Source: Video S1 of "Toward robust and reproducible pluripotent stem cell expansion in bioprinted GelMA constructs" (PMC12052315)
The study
The authors 3D-bioprint human induced pluripotent stem cells (hiPSCs) in gelatin methacryloyl (GelMA) scaffolds, let them multiply in place, and then differentiate them. They compare GelMA types and early treatments given after printing: the ROCK inhibitor Y-27632 or the cloning supplement CloneR2.

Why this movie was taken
To examine a complex tissue, the human chambered muscle pump (hChaMP), after cardiac differentiation. The hiPSCs carry cyclin D2 overexpressed under the myosin heavy chain gene. This hChaMP received Y-27632, the standard treatment; a companion movie shows a CloneR2-treated one. Differentiation was started after 9 days of expansion, with rocking at 3 rpm, and the movie was recorded on day 43 of differentiation. It is a single-panel colour view of one region of the tissue, taken with a ZEISS Axiocam 208 microscope camera; no fluorescent marker is described. Frame interval and duration are not stated, and no clock is printed. Scale bar 200 µm.

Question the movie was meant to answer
Does this region of the Y-27632-treated tissue show any movement at this stage, and if so, of what kind?

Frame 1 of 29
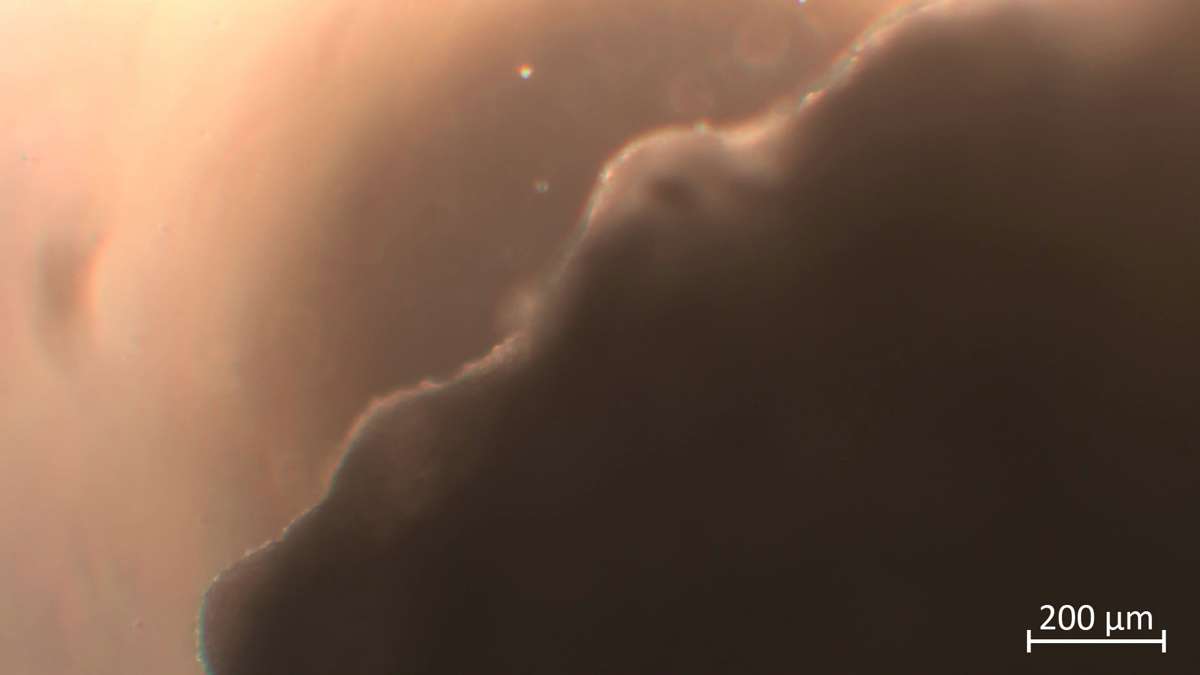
The subject is a human chambered muscle pump, grown from hiPSCs that multiplied inside printed GelMA before being directed toward heart muscle. Y-27632 blocks ROCK-driven actomyosin contraction, which otherwise kills many freshly dissociated hiPSCs, so its early use mainly decides how many cells survive to build the tissue. Once cells become cardiomyocytes, the myosin heavy chain promoter should raise cyclin D2 and favour cell-cycle activity. In working cardiac tissue, spontaneous depolarization releases calcium, sarcomeres shorten, and gap junctions pass the signal on, so neighbouring cells pull together and relax in rhythm. The movie tests whether that happens here at day 43.

The tissue now forms a thick mass that blocks most transmitted light, consistent with dense cells and matrix, although opacity alone cannot identify cardiomyocytes or show that they are alive. Its free margin is continuous but lobed over hundreds of micrometres, probably from uneven growth or remodelling of the gel. One thinner, more translucent lobe contains a darker patch and gives a useful landmark for local shortening. One frame cannot reveal beating: contraction should displace the margin repeatedly and return it, whereas drift would carry the whole tissue one way, and flow could shift the loose particles in the medium.

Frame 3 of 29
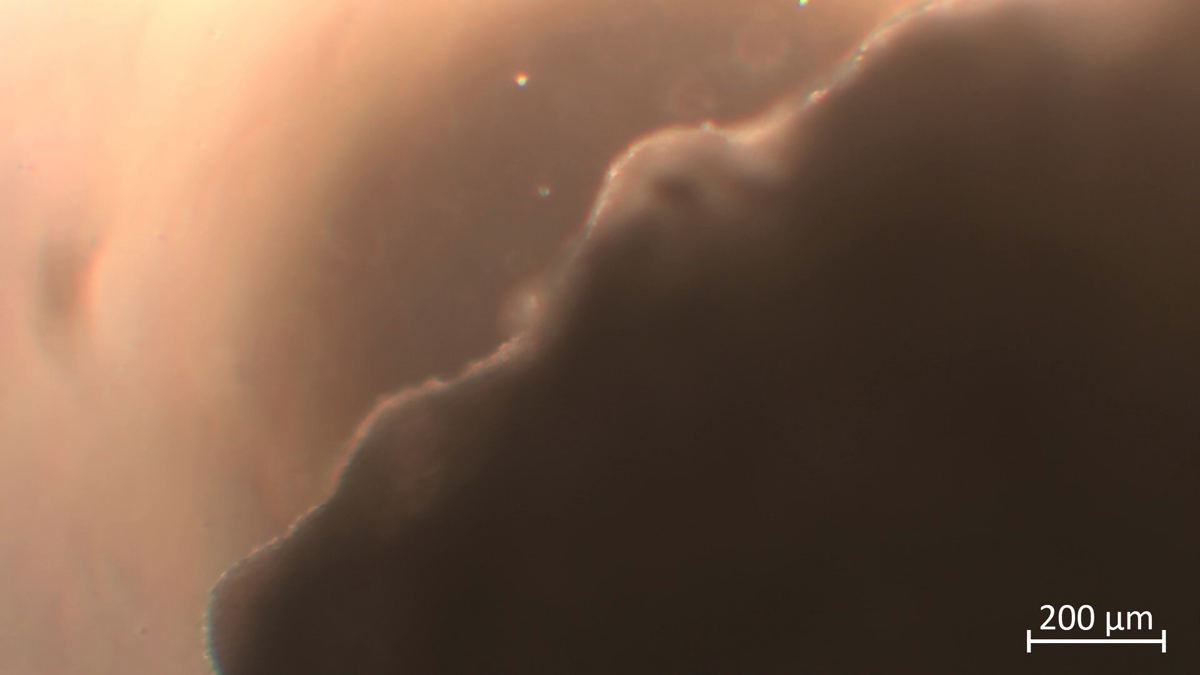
The tissue edge draws inward, as expected if cardiomyocytes in the mass have begun to shorten and pull on the matrix they share. The free margin shifts by roughly 10 µm toward the dense body, mostly in the second half of the interval. The lowest lobe and the near side of the translucent lobe move most, while the dark patch inside that lobe moves less. Such unequal displacement suggests slight deformation as well as bodily movement, and the soft outgrowth in the cleft between lobes also changes focus, so some motion may run in depth.

The blurred shadow in the medium stays put and the two loose particles shift in different directions, which argues against a simple camera or stage shift. Fluid stirred by the tissue, or a current rocking it, could move them. Excitation–contraction coupling is therefore a plausible cause, but only a return of the margin and a repeat would establish beating.

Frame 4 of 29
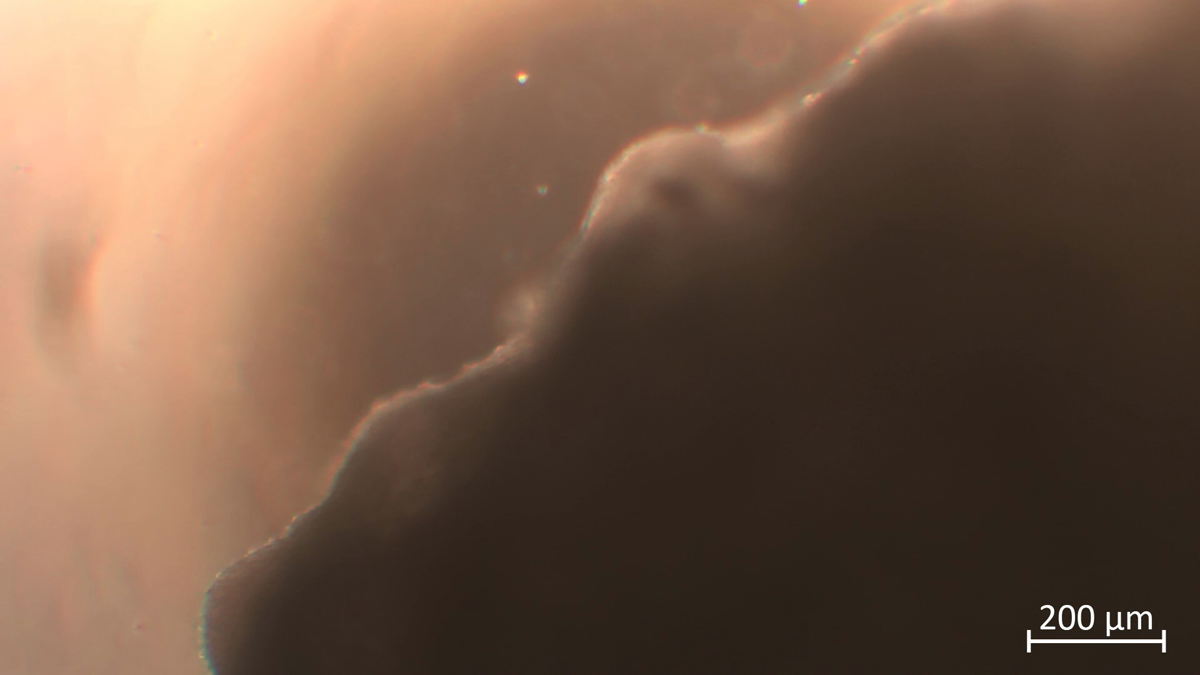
The tissue lets go and moves back outward, completing most of what looks like one contraction–relaxation cycle. The margin moves by roughly 6–10 µm in one interval, most along the edge beyond the translucent lobe, which is already back at its starting place. The lowest lobe has repaid only about two-thirds of its pull and the dark patch and cleft outgrowth about half of theirs. This reversal weakens one-way drift as an explanation, and the uneven return suggests that regions of the mass relax at slightly different times, although differences in depth could contribute.

In relaxing cardiomyocytes, SERCA and the sodium–calcium exchanger clear cytosolic calcium, cross-bridges detach, and titin and stretched matrix restore length; that probably underlies this recoil, but calcium is not measured here. The particle nearest the tissue swings outward by about 4 µm, having swung inward as the tissue pulled. It moves less than the margin, so the tissue probably drags the nearby medium, although a current moving both is not excluded. A second inward pull is still needed to show rhythm.

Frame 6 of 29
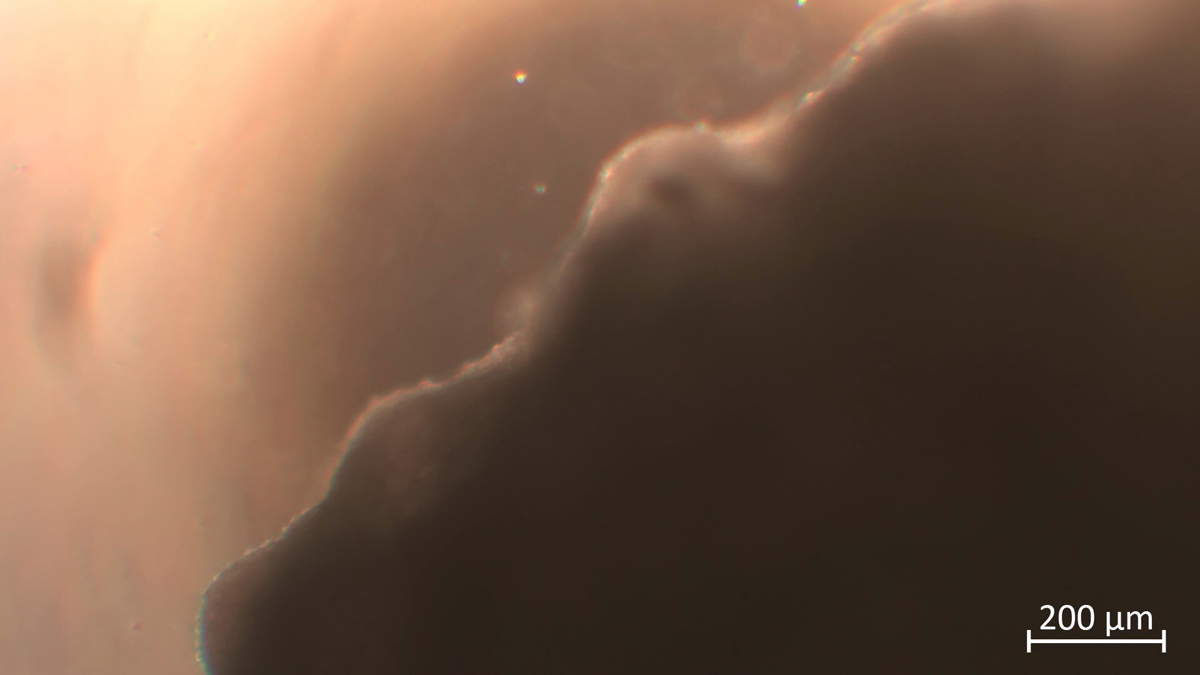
The tissue finishes relaxing and reaches an extended position close to where the movie began, and no second inward pull appears. The lowest lobe, the shoulder above it, the near rim of the translucent lobe and the dark patch all settle roughly 5 µm farther outward over two intervals, and the cleft outgrowth follows by about 3 µm. Relaxation here therefore has a fast phase and a slower tail shared by the whole region, including its deeper parts.

If the earlier stroke was a beat, the tail could come from cardiomyocytes still clearing calcium and detaching their last cross-bridges, or from matrix releasing its remaining elastic strain. Neither is measured. The two loose particles shift only 2–3 µm in the same direction, so drift could account for part of it but not all. A diastole-like rest would fit pacemaker-like cells depolarizing slowly toward threshold, but only another contraction can show that, and the unknown frame interval leaves the rate undetermined.

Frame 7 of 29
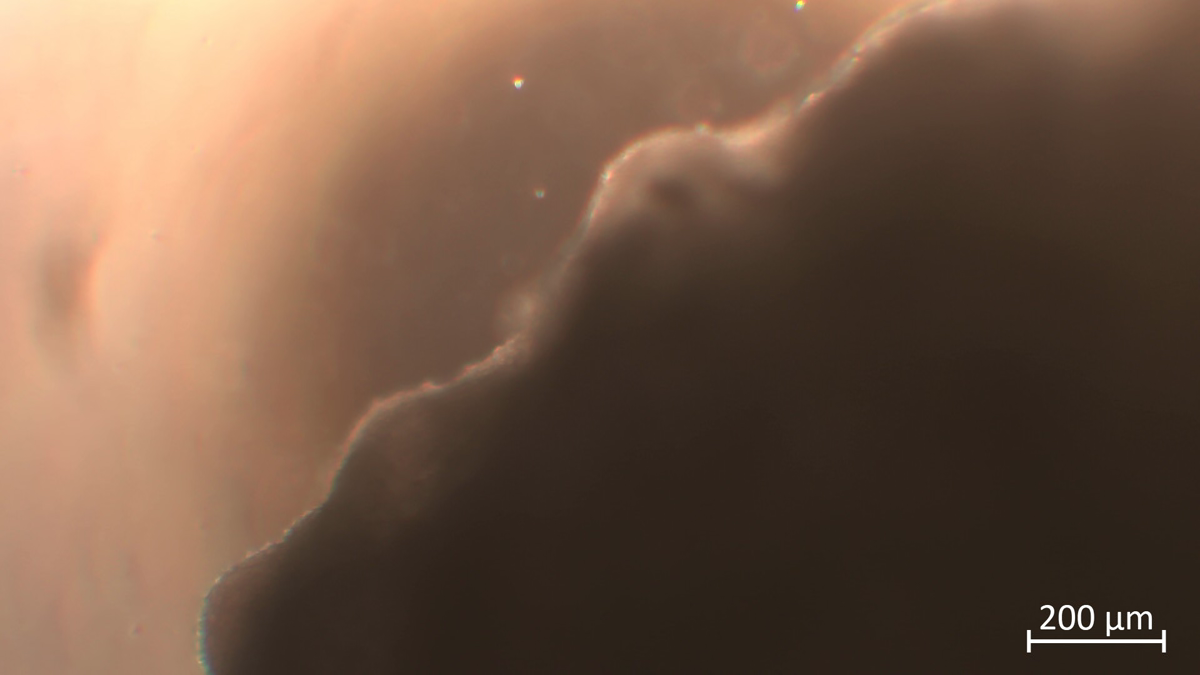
The tissue stays near its resting shape, with no stroke and no clear local shortening. The whole region, including the lobe's dark patch and the cleft outgrowth, slides by about 2–4 µm in one direction. Because the parts move almost together, this looks like the region being carried rather than deforming. An identical small slide at frame 2 came just before the first stroke, so it may be the first moment of a pull transmitted from outside the view, but it is too small to call a contraction.

If the earlier stroke was a beat, local cardiomyocytes are probably in their quiet phase, with calcium low and any pacemaking cells depolarizing toward threshold. Neither calcium nor voltage is measured here. The two loose particles beside the upper lobe travel roughly 7–9 µm the same way, farther than the tissue, so the medium is moving too. A slow current nudging the tissue is therefore an equally good explanation for this small slide, whereas the earlier stroke was larger in the tissue than in the medium near it.

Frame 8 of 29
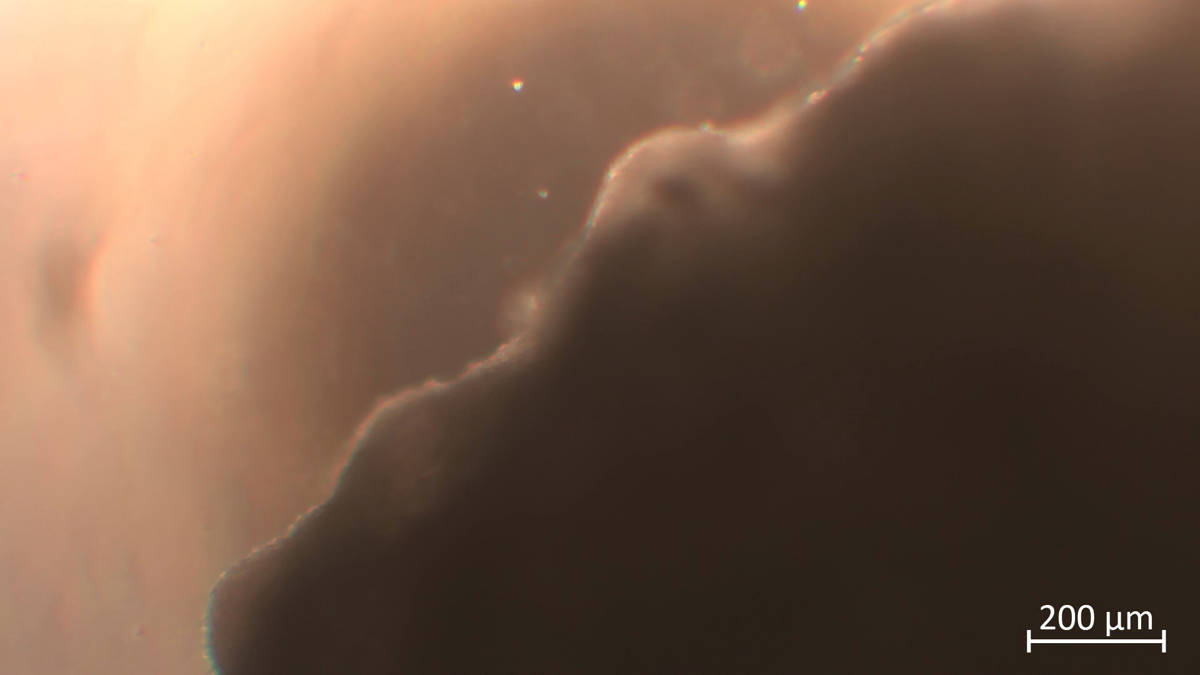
The tissue pulls inward again, the second stroke after a pause, so the movement now looks repetitive. The lowest lobe retreats by roughly 11 µm, the shoulder above it by about 10 µm and the translucent lobe by 7–8 µm. This fits another round of depolarization, calcium release and sarcomere shortening, probably in cardiomyocytes coupled across this region, although neither voltage nor calcium is recorded.

This stroke closely repeats the first: each landmark returns to within about a micrometre of its earlier inward position, five frames later. The dark patch and cleft outgrowth again shift by about 6–7 µm, and the outgrowth again sharpens, so the motion in depth repeats as well. Such fidelity is what one contracting network pulling along the same paths would produce. Cells deeper in the mass or outside the view may drag this region, with the lowest lobe yielding most. The nearest particle moves about 5 µm the same way, probably with stirred fluid, but the blurred shadow stays put, arguing against a stage shift. A second recoil would strengthen the case for beating.

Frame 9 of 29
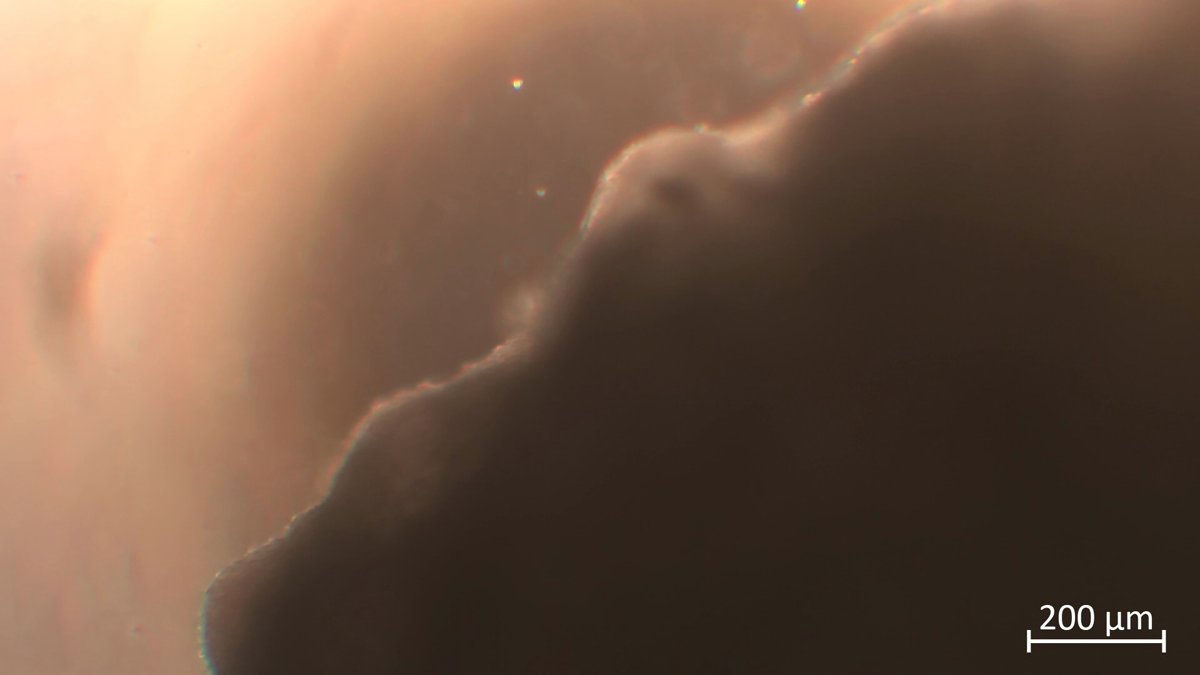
The tissue moves back outward, beginning a second relaxation that repeats the first and strengthens the case for beating. The edge slides by roughly 6–8 µm, about two-thirds of the way back at the lowest lobe, while the edge beyond the translucent lobe is already fully returned. The lobe's dark patch and the cleft outgrowth return only about 3 µm. This is the same uneven, half-relaxed shape seen five frames earlier, which hints at a rhythm, though two cycles cannot show regularity.

A deformation pattern that recurs this closely suggests a real regional order, with one end of the margin released before the lowest lobe and the deeper parts, rather than random drift. The outgrowth begins to blur but stays sharper than at rest, so its motion in depth is also only partly reversed. The nearest particle moves about 4–5 µm the same way and the farther one less, as expected if the recoiling tissue pushes the medium beside it. Calcium clearance and cross-bridge detachment in coupled cardiomyocytes remain the likely cause, still unmeasured.

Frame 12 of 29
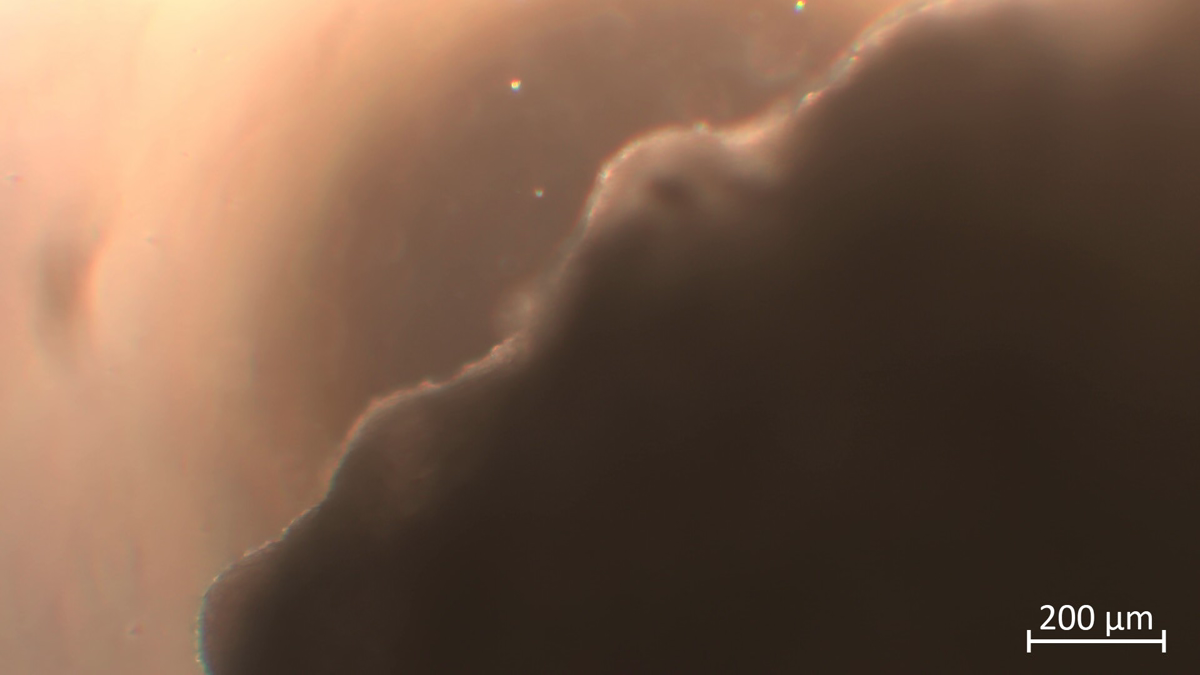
The tissue contracts again, weakly, before it has fully relaxed, then springs back to rest. By frame 11 the lowest lobe, the cleft margin and the edge beyond the translucent lobe stand roughly 5 µm inside their resting places, and the dark patch and cleft outgrowth about 3 µm. By frame 12 all of them have moved outward by about 5–7 µm. The lowest lobe's pull is about half the size of the first two, but it is nearly as large at the far edge, so it involves the whole region rather than one loose flap.

This inward position comes only three frames after the last, against five before. Some cardiomyocytes may have fired early, giving a weaker, partly filled calcium transient and a smaller pull. Equally, the camera may have caught an ordinary beat at another moment of its cycle, which would mean that the frames are too sparse to follow each beat. The nearest particle swings in and then out with the tissue by a few micrometres. The return in a single interval is too quick and too shared to be slow viscoelastic settling.

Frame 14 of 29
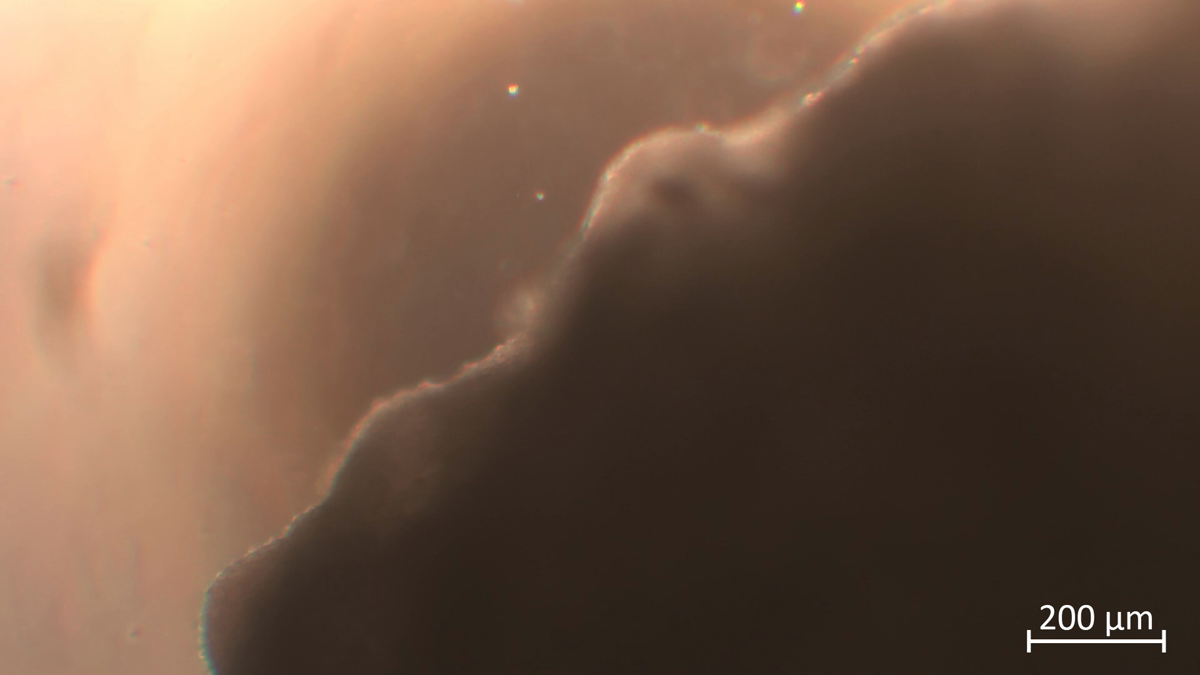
The tissue begins to draw inward again, probably with another round of depolarization, calcium release and cross-bridge cycling. The lowest lobe retreats by roughly 7 µm in all, spread over both intervals, and the near side of the translucent lobe and its dark patch shift by about 4–5 µm. The edge beyond the translucent lobe has hardly come in, so the pull is uneven. The cleft outgrowth sharpens, as in the earlier strokes, suggesting that the same motion in depth is returning.

The shape reached at frame 14 closely matches the half-relaxed shape at frames 4 and 9, although here the tissue is leaving rest instead of approaching it. The lowest lobe and deeper parts may both engage first and release last, so that contraction and relaxation pass through one shape. Alternatively the frames are sampling different beats at different moments, which could make the order misleading.

The nearer particle moves mainly in the first half, so a current explains the uneven pull poorly. The next frames should show whether this is a small beat or part of a larger one.

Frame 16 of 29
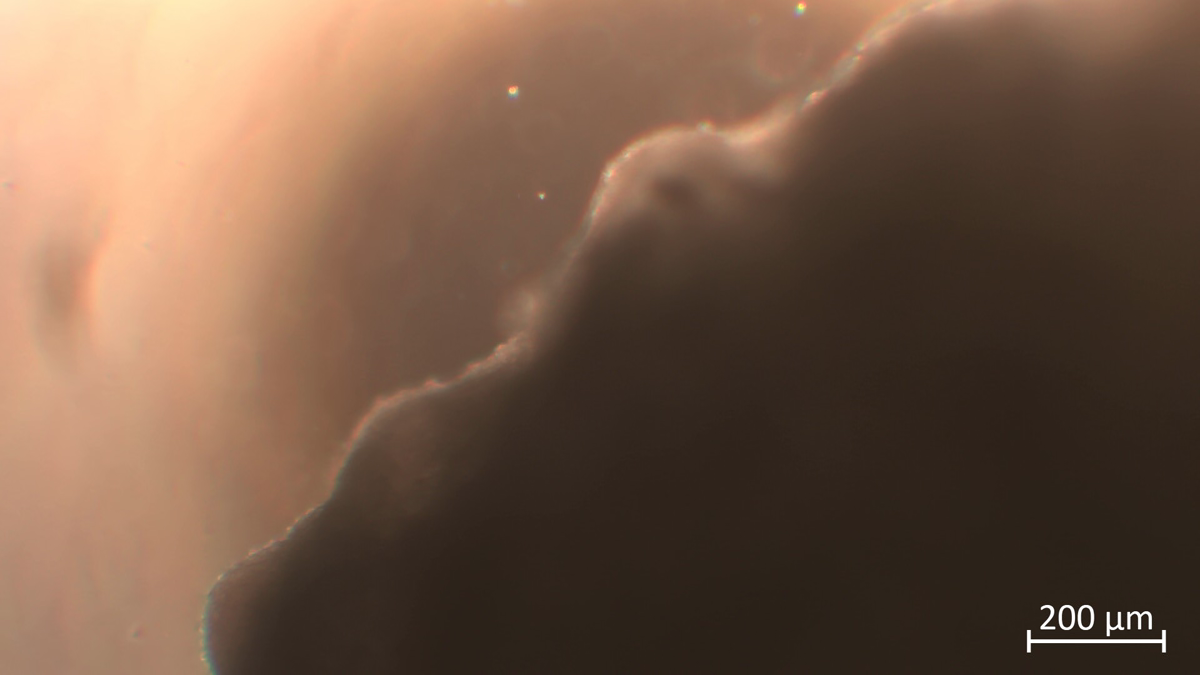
The tissue deepens its pull and reaches full contraction at frame 16, so the stroke that began at frame 14 was still under way. The cleft margin and the edge beyond the translucent lobe now move in by about 6 µm, while the lowest lobe adds about 4 µm and the dark patch 2–3 µm. The part that had lagged is therefore the part that now moves most, and the region ends in nearly the same shape as at frame 11, five frames earlier.

Contraction may have spread along the margin from the lowest lobe toward the far edge, as neighbouring cardiomyocytes were recruited through gap junctions or simply pulled through shared matrix. A wave in well-coupled heart tissue would usually cross this distance very quickly, so sparse sampling of separate beats is at least as likely as a slow spread. The cleft outgrowth softens while the margin is still drawn in, so its motion in depth does not follow the sideways pull exactly. The loose particles shift by only a few micrometres, offering little support for a strong current.

